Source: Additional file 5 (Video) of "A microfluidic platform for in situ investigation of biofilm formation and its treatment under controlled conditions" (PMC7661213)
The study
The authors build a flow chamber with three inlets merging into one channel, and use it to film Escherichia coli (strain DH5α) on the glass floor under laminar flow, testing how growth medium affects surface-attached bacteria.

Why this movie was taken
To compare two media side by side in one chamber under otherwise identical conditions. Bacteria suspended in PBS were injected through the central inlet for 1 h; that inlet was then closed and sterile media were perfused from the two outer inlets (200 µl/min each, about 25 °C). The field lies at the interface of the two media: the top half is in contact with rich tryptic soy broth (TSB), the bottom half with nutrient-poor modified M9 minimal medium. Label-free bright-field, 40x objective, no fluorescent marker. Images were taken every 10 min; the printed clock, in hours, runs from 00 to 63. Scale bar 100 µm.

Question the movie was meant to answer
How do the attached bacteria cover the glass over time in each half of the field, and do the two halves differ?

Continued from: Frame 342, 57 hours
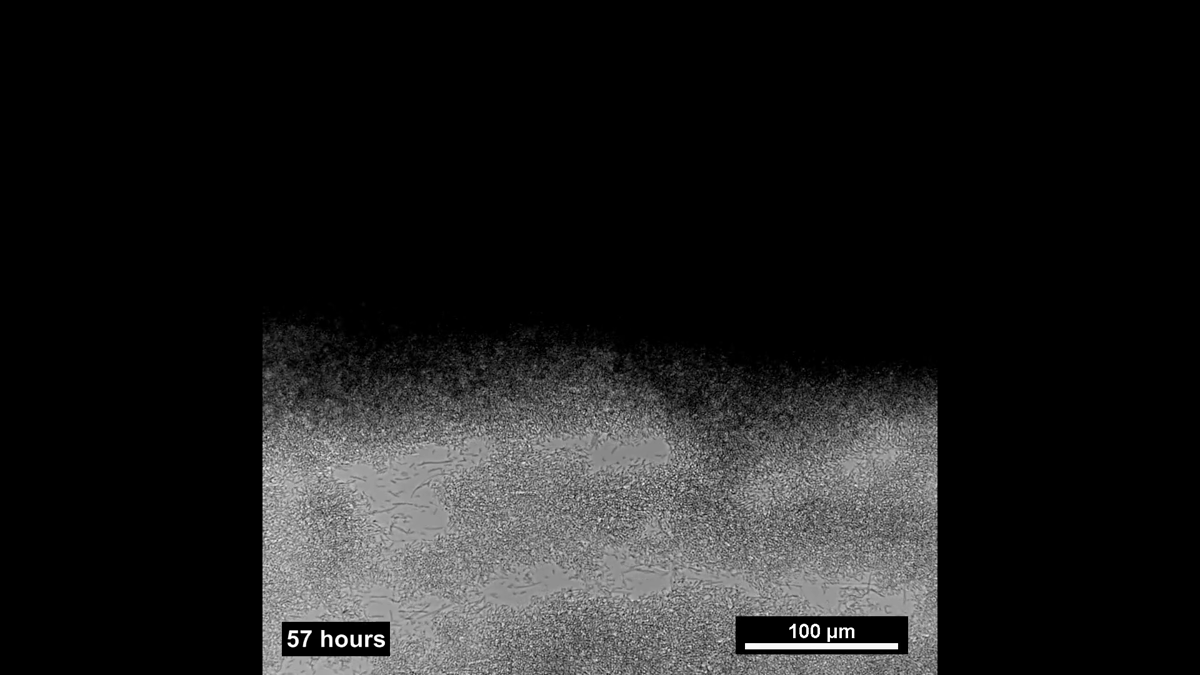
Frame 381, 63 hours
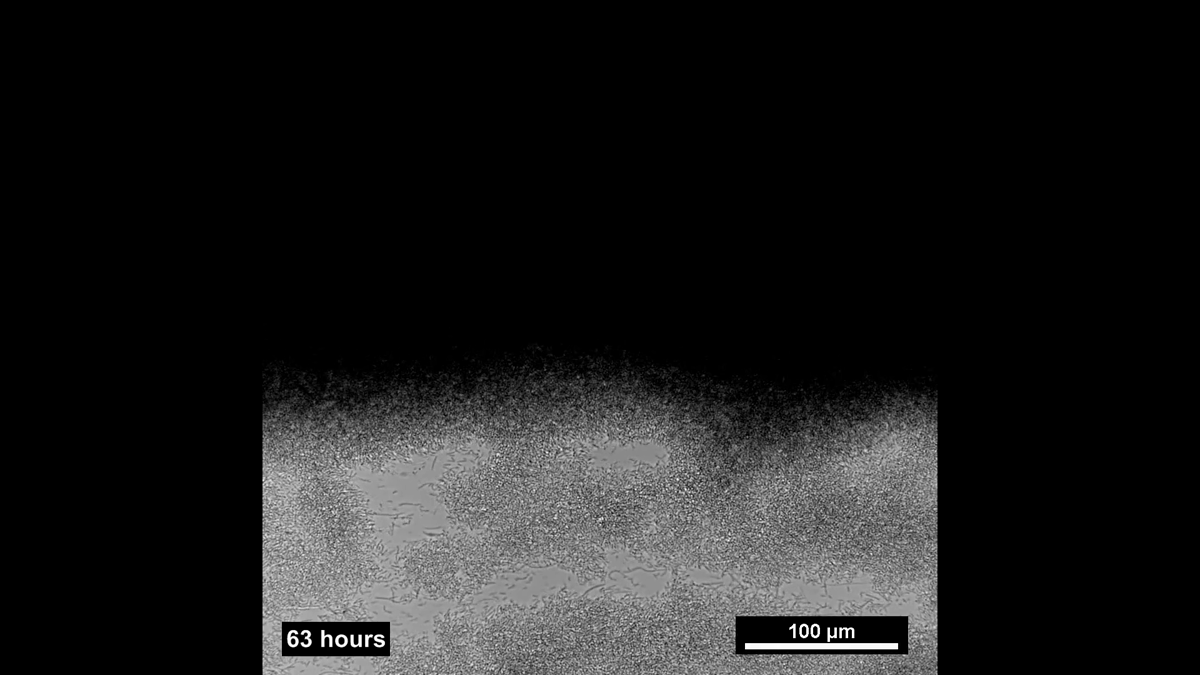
The TSB-side biofilm resumes thickening after a pause, so the stall I described was not a fixed limit. Between about 57 and 59 hours shedding slightly outruns growth: the opaque front slips back several micrometres, most downstream, and the tongue over the interface colony pales and loses its sharp edge, perhaps as loose upper layers shear off. From about 59 hours the front turns, regains its former position by 60 to 61, and then moves beyond it toward M9, about 30 µm in all upstream and 15 to 20 µm downstream. The basal mat's edge moves only about 10 µm, so the light-to-opaque transition steepens, consistent with layers building where diluted TSB still feeds cells.

M9 bacteria sort into denser colonies and cleaner glass. Stray rods disappear, and a loose bridge below the large upstream gap thins into an open lane. Small downstream gaps near the interface keep filling and the colony beneath the tongue darkens again, possibly helped by TSB nutrients, while colonies far from TSB change little.

By 63 hours, TSB supports continuous, thick cover, while M9 sustains patchy, much thinner colonies. Bright-field alone cannot separate slower division from poorer retention.

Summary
Attached *E. coli* cover glass when division and retention outpace detachment. At 00 hours, sparse, mostly flow-aligned rods founded both halves, about a fifth to a quarter denser in M9. After a first wave of elongation near 2 hours, TSB cover dipped as rods were shed. From about 4 hours, lineages that kept their daughters formed microcolonies; by 16 hours these were streaks with nearly fixed upstream heads and loose downstream tails, probably extended by sliding or recaptured daughters. Streaks merged by 24 hours, and after 28 hours crowded cores probably began stacking cells in layers, perhaps held by matrix that bright-field cannot show.

The halves then diverged in form. By 40 hours TSB colonies had fused into a nearly continuous mat, which closed its last large gap by about 46 hours. From 47 hours it became opaque, starting farthest from M9 and reaching near the interface by 55, then pausing and briefly retreating before advancing again from about 59. M9 colonies mostly stopped thickening between 40 and 45 hours and several paled, while some gaps filled and others cleared. The opacity gradient suggests nutrient supply controls TSB-side thickness, although shear was not measured; a companion TSB-only chamber darkens across its whole field by 44 to 45 hours, as expected without an interface.

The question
Yes, the halves differ, in rate from early on. M9 starts and stays fuller at first, but TSB cover doubles from 8 to 16 hours while deep M9 gains about half, and TSB overtakes at about 20 hours. TSB then gives nearly continuous cover by 40 hours, complete or nearly so by about 46. M9 colonies also cover most of their glass by 63 hours, but bare gaps persist and the layer stays much thinner. Final thickness therefore differs more than final coverage.

The movie answers clearly for coverage in this field (20, 40 and 63 hours), but only partly for the cause: opacity hides the TSB-side glass later, roof growth could add shading, media mix near the interface, and division cannot be separated from retention. In the companion M9-only movie, sparser at the start, film keeps thickening to 61 hours, so M9 alone need not explain the plateau here; the thick TSB mat may divert flow and raise shear on the M9 side, a guess.

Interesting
1. Colonies spread mainly downstream while their upstream fronts hardly move (16 to 45 hours). Daughters may be recaptured within tens of micrometres; elsewhere, about half of detached *E. coli* reattached at moderate shear (PMC11263347). The asymmetry is clear; recapture is likely. Track single cells at seconds-scale intervals, mix two fluorescent strains, or reverse the flow.

2. Long chains or filaments are about twice as common in M9 by 8 hours, and between 40 and 63 hours a large upstream M9 gap loses short rods and keeps a few of them. Long cells may grip better or have stalled in division; a TSB-side chain held by one end at about 27.5 hours shows that one anchor can suffice. The pattern is visible; the causes are guesses. Image membrane and DNA stains, step up the shear, and compare adhesin or matrix mutants.

3. The TSB mat darkens ever faster from about 36 hours, then its front pauses from 55, retreats slightly from 57 to 59, and advances again. Thickness may feed back on retention until loose layers shear off and growth resumes. Confidence is moderate to low, because opacity saturates and the roof may contribute. Use confocal stacks of constitutively fluorescent cells, and count cells in the outflow.

